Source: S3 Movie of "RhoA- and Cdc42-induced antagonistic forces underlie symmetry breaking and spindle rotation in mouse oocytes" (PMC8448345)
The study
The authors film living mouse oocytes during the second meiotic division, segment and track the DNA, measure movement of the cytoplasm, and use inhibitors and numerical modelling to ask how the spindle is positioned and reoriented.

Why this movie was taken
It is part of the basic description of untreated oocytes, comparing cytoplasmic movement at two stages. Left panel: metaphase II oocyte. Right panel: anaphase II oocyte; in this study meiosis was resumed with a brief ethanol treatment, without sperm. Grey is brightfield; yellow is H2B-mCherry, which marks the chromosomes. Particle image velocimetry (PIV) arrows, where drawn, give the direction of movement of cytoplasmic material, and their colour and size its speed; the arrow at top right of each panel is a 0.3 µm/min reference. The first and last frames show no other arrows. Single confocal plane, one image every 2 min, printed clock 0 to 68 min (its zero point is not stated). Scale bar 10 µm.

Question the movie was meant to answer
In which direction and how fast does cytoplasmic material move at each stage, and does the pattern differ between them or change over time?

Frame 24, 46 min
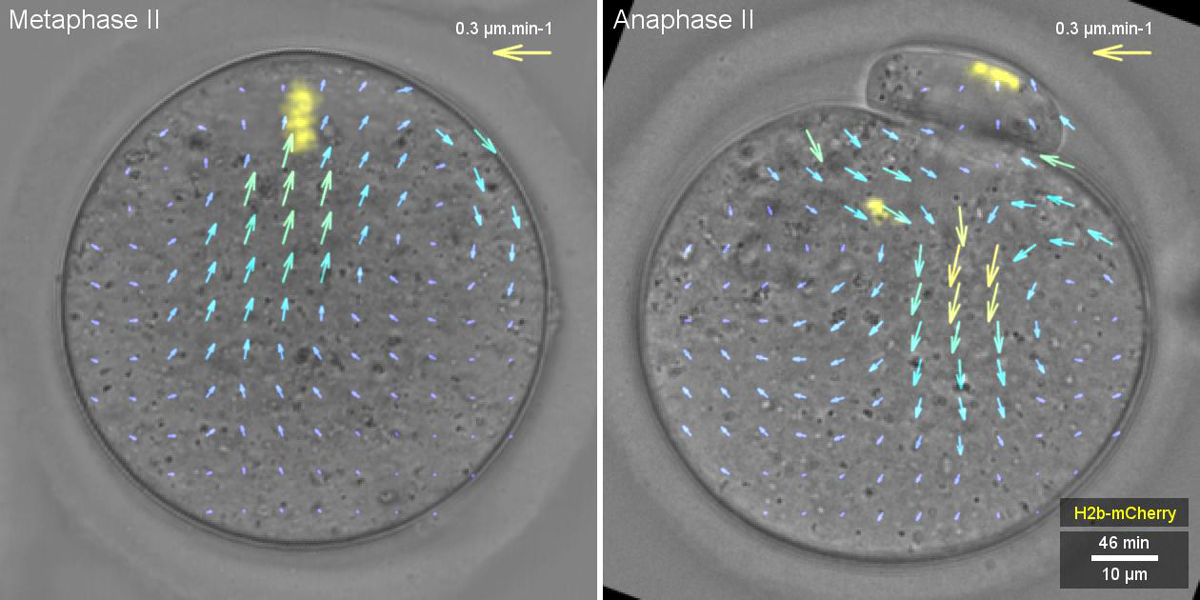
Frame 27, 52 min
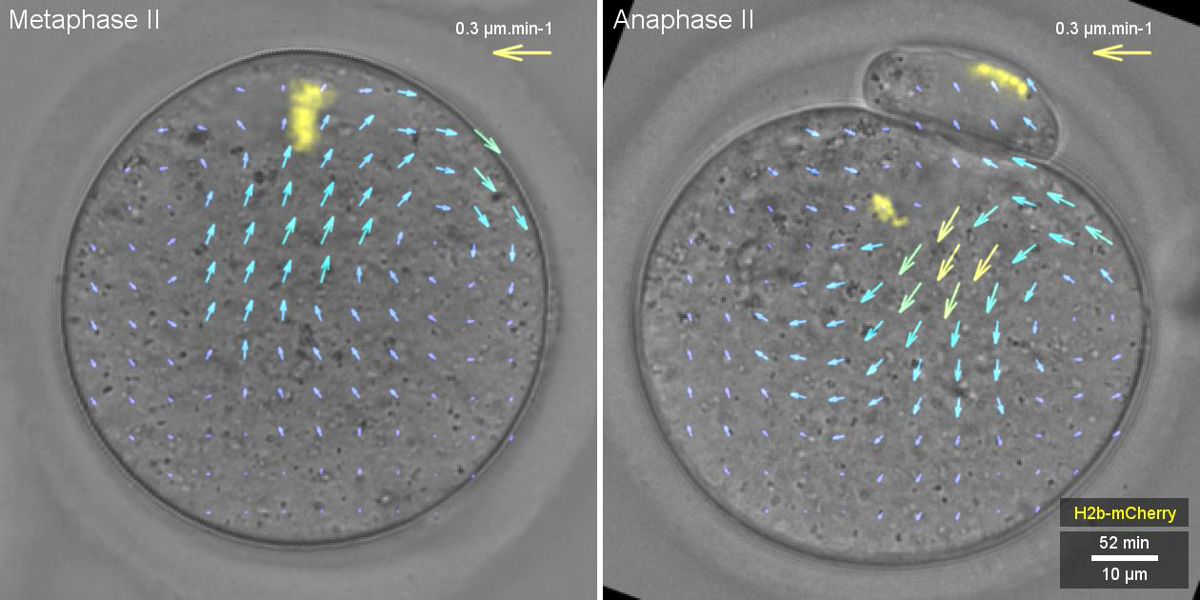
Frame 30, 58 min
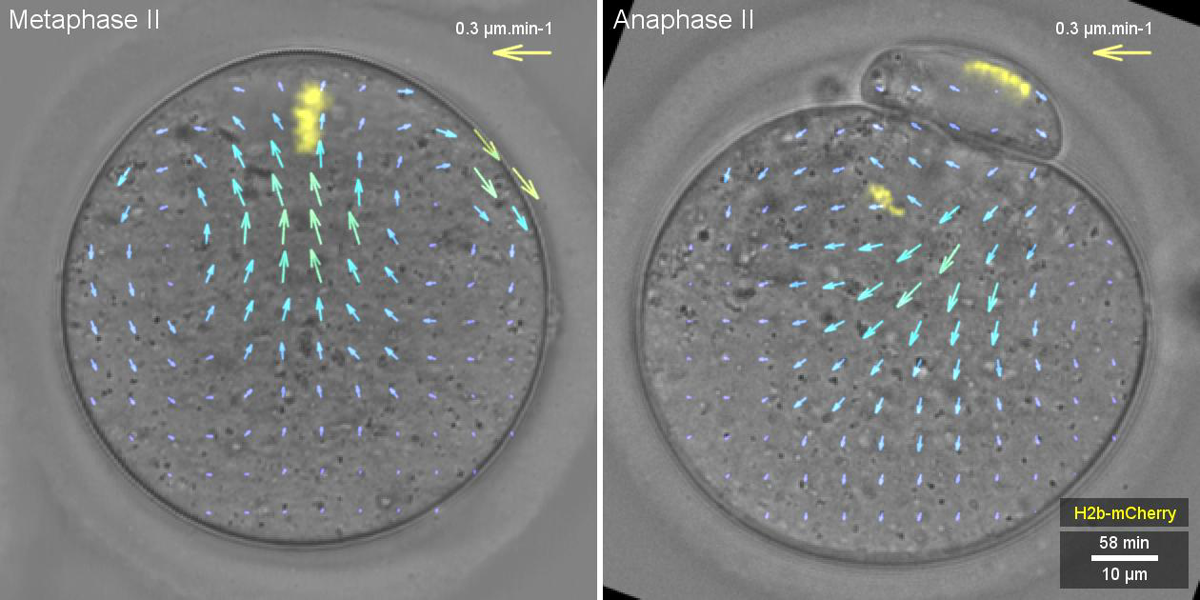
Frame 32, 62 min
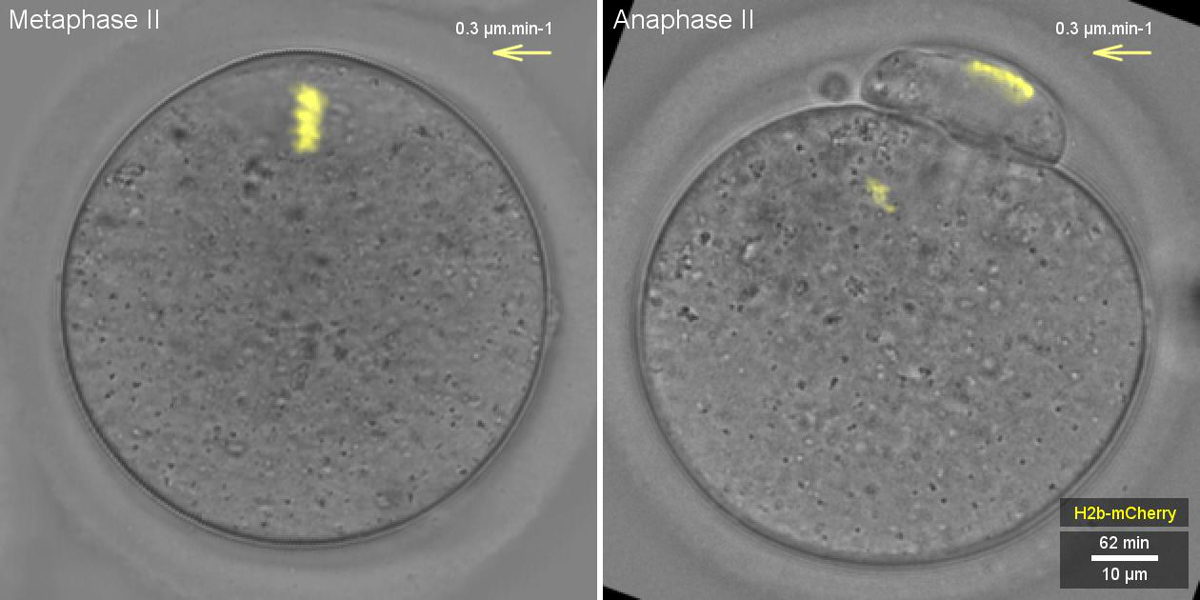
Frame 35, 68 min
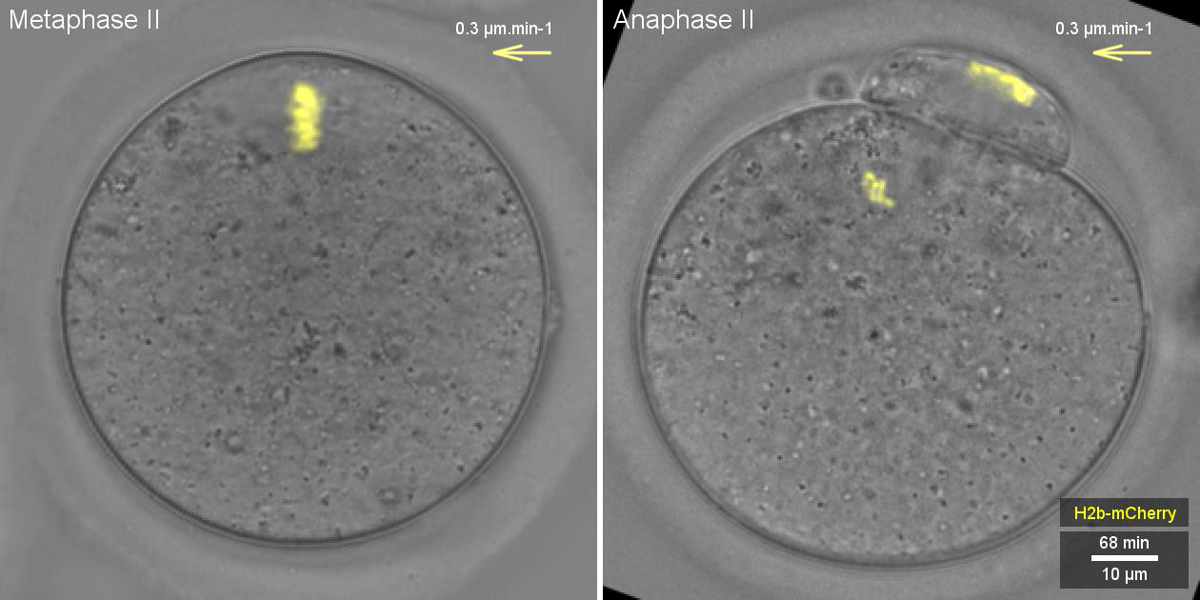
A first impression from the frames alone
The egg's chromatids drift back across the spindle axis, not along it. From 52 to 68 min the inner set moves about 3 µm toward the cortex and 1-2 µm away from the polar body side, while the polar body set hardly moves. Estimated from the close-ups, most of this shift is perpendicular to the line joining the two sets; their separation changes by only about 1 µm while the tilt falls from about 49° to just under 40°. My notes suggested residual spindle tension, but tension along the spindle should shorten that distance. A transverse move fits better with release of an inward force, elastic recoil, or a new pull toward the cortex over the resorbed bulge. Weak arrows between this set and the cortex point the same way at 56-60 min, as in the metaphase pattern, so chromatin-driven streaming toward the cortex could be restarting. The cause is inference.

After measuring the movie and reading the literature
Egg's chromatids shift outward as polar body closes
While the second polar body pinches off, the chromosomes that stay in the mouse egg stop sinking and shift 2-4 µm outward in the four untreated eggs measured, but what moves them was not tested.

The cause was not tested, and the movie is one plane with a focus change in the middle of the event.

At the end of meiosis II the mouse egg keeps one set of chromatids and expels the other. The first reader saw the kept set move back out after rotation, across the line joining the sets. The endpoints hold: between 52 and 68 min it moves 3.4 µm, about 3.1 across and 1.4 along that line; separation falls 26.5 to 25.5 µm and tilt 48.5° to 39.2°. The egg itself stays put. But the set dims at about 60-64 min and its centroid steps by about 1 µm. Before that the move is about as much axial as transverse (1.1 and 1.2 µm). So an outward shift is secure here; a mainly transverse one is not.

An outward excursion occurs in 4 of 4 control eggs measured: this one and S8, S2 and S10 control. S8, a z-projection, is the cleanest: after sinking until frame 27 the set reverses by about 3.8 µm in 6 min, mainly transverse and with falling tilt, as the polar body rounds off. S2 and S10 speak against calling this a reversal of rotation: both sets move, tilt rises, and the inner set then sinks 4.6-5 µm. Tilt falls in 2 of 4 in total.

The first reader rightly doubted simple tension between the sets. Relaxation of the furrow's inward push is my leading reading (about 50%): the contact zone moves outward, and the authors' S1D has the furrow base returning outward. Against it, drift begins before the ring has finished closing, and in S2 the rise coincides with constriction, so active constriction is a serious rival (about 25%). A restart of chromatin-driven streaming is not supported. No cap reappears in S8, the only F-actin egg, though early caps are readily detected (Fig 4C), and deep flow is not metaphase-like, at low correlation. Two results leave cortical pull open: the set outpaces its neighbours late, partly from the focus step, and one Cdc42T17N egg shows no rebound, with a confounding small polar body. 'Across the spindle axis' needs care too, since the late spindle is kinked.

The paper plots pieces of this (Fig 4C, Fig 1E, S1D) without comment in the text read. Fig 5, which bears on cortical pull, was not opened, and no calls remain. Nearest outside work has the spindle remnant holding the female pronucleus inward, with later slow inward movement. This is a modest mechanical detail of polar body closure, probably ordinary.

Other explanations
1. Active constriction of the ring: closure flow or squeezing at the neck carries the spindle outward or sideways (about 25%). For: leftward flow of 0.2-0.4 µm/min right of the set at 53-62 min; S2 rises during constriction. Against: that flow points left and inward while the set moves outward; S8 reverses at rounding off.

2. Cortical attraction or restarted metaphase-like streaming (about 12%). For: the paper shows nocodazole-detached inner clusters moving to the cortex and says control oocytes have similar local flows above inner clusters; the set outpaces its neighbours late; no rebound in one Cdc42T17N oocyte (small polar body confounds). Against: in S8, 1 of 1 with F-actin label, left cortex stays at 1.17-1.22 times cytoplasm during the rebound against 2.3-3.0 for early caps, and F_In is at its lowest; deep flow is mixed, not metaphase-like, though low in correlation; the set sinks again in 2 of 2.

3. Shortening or pivoting of a bent spindle (about 8%). For: nearly half of the move before the focus change is axial. S10 middle shows a pure axial move of about 6 µm at 80-88 min. Against: S8 is mainly transverse.

4. Focus change or egg motion as the whole effect (under 5%). A move of about 1.6 µm precedes dimming, and S8 is a z-projection; but focus may create much of the sideways part.

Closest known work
PMC8448345 (opened; source) is nearest. Same: late reversal of d_In and alpha plotted in Fig 4C, small rise in Fig 1E, outward return of the furrow in S1D, and cortical attraction of detached inner clusters. Left as new: only that an outward excursion occurs in 4 of 4 control oocytes measured, and is followed by sinking in the 2 filmed long enough.

PMC7864974 (opened by keyword). Same: the spindle remnant holds the female pronucleus away from the surface; later slow inward movement. Differs: tracked from pronuclear formation, after this stage.

PMC8404465 (opened by keyword): actin cap and RanGTP at fertilization; nothing on this drift in the passages returned.

PMC3179692 (abstract only): second polar body forces; not tested for this. Source ref 32 (Wang and colleagues) not found or read.

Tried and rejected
Whole-egg drift or turning in the main oocyte: rejected. Membrane landmarks were ambiguous along the membrane and not used. PIV on the main movie with arrows masked was noisy; repeated on S1. First S10 tracking caught panel labels; redone on yellow. First S8 cortex fit failed; redone with a fixed centre and early caps as positive control. The S2 egg fit scatters by several px, about 1 µm uncertainty; S8 and S10 tracks, including Cdc42T17N, were not corrected for egg motion. The S8 cortical sector next to the polar body rises from 1.25 to 1.40 but borders the bright polar body and cannot be read as a cap. Ring closure was judged by eye in S8 and S2 and not timed in S10. S6, S7, S9, S11 were not opened (limit of 5).

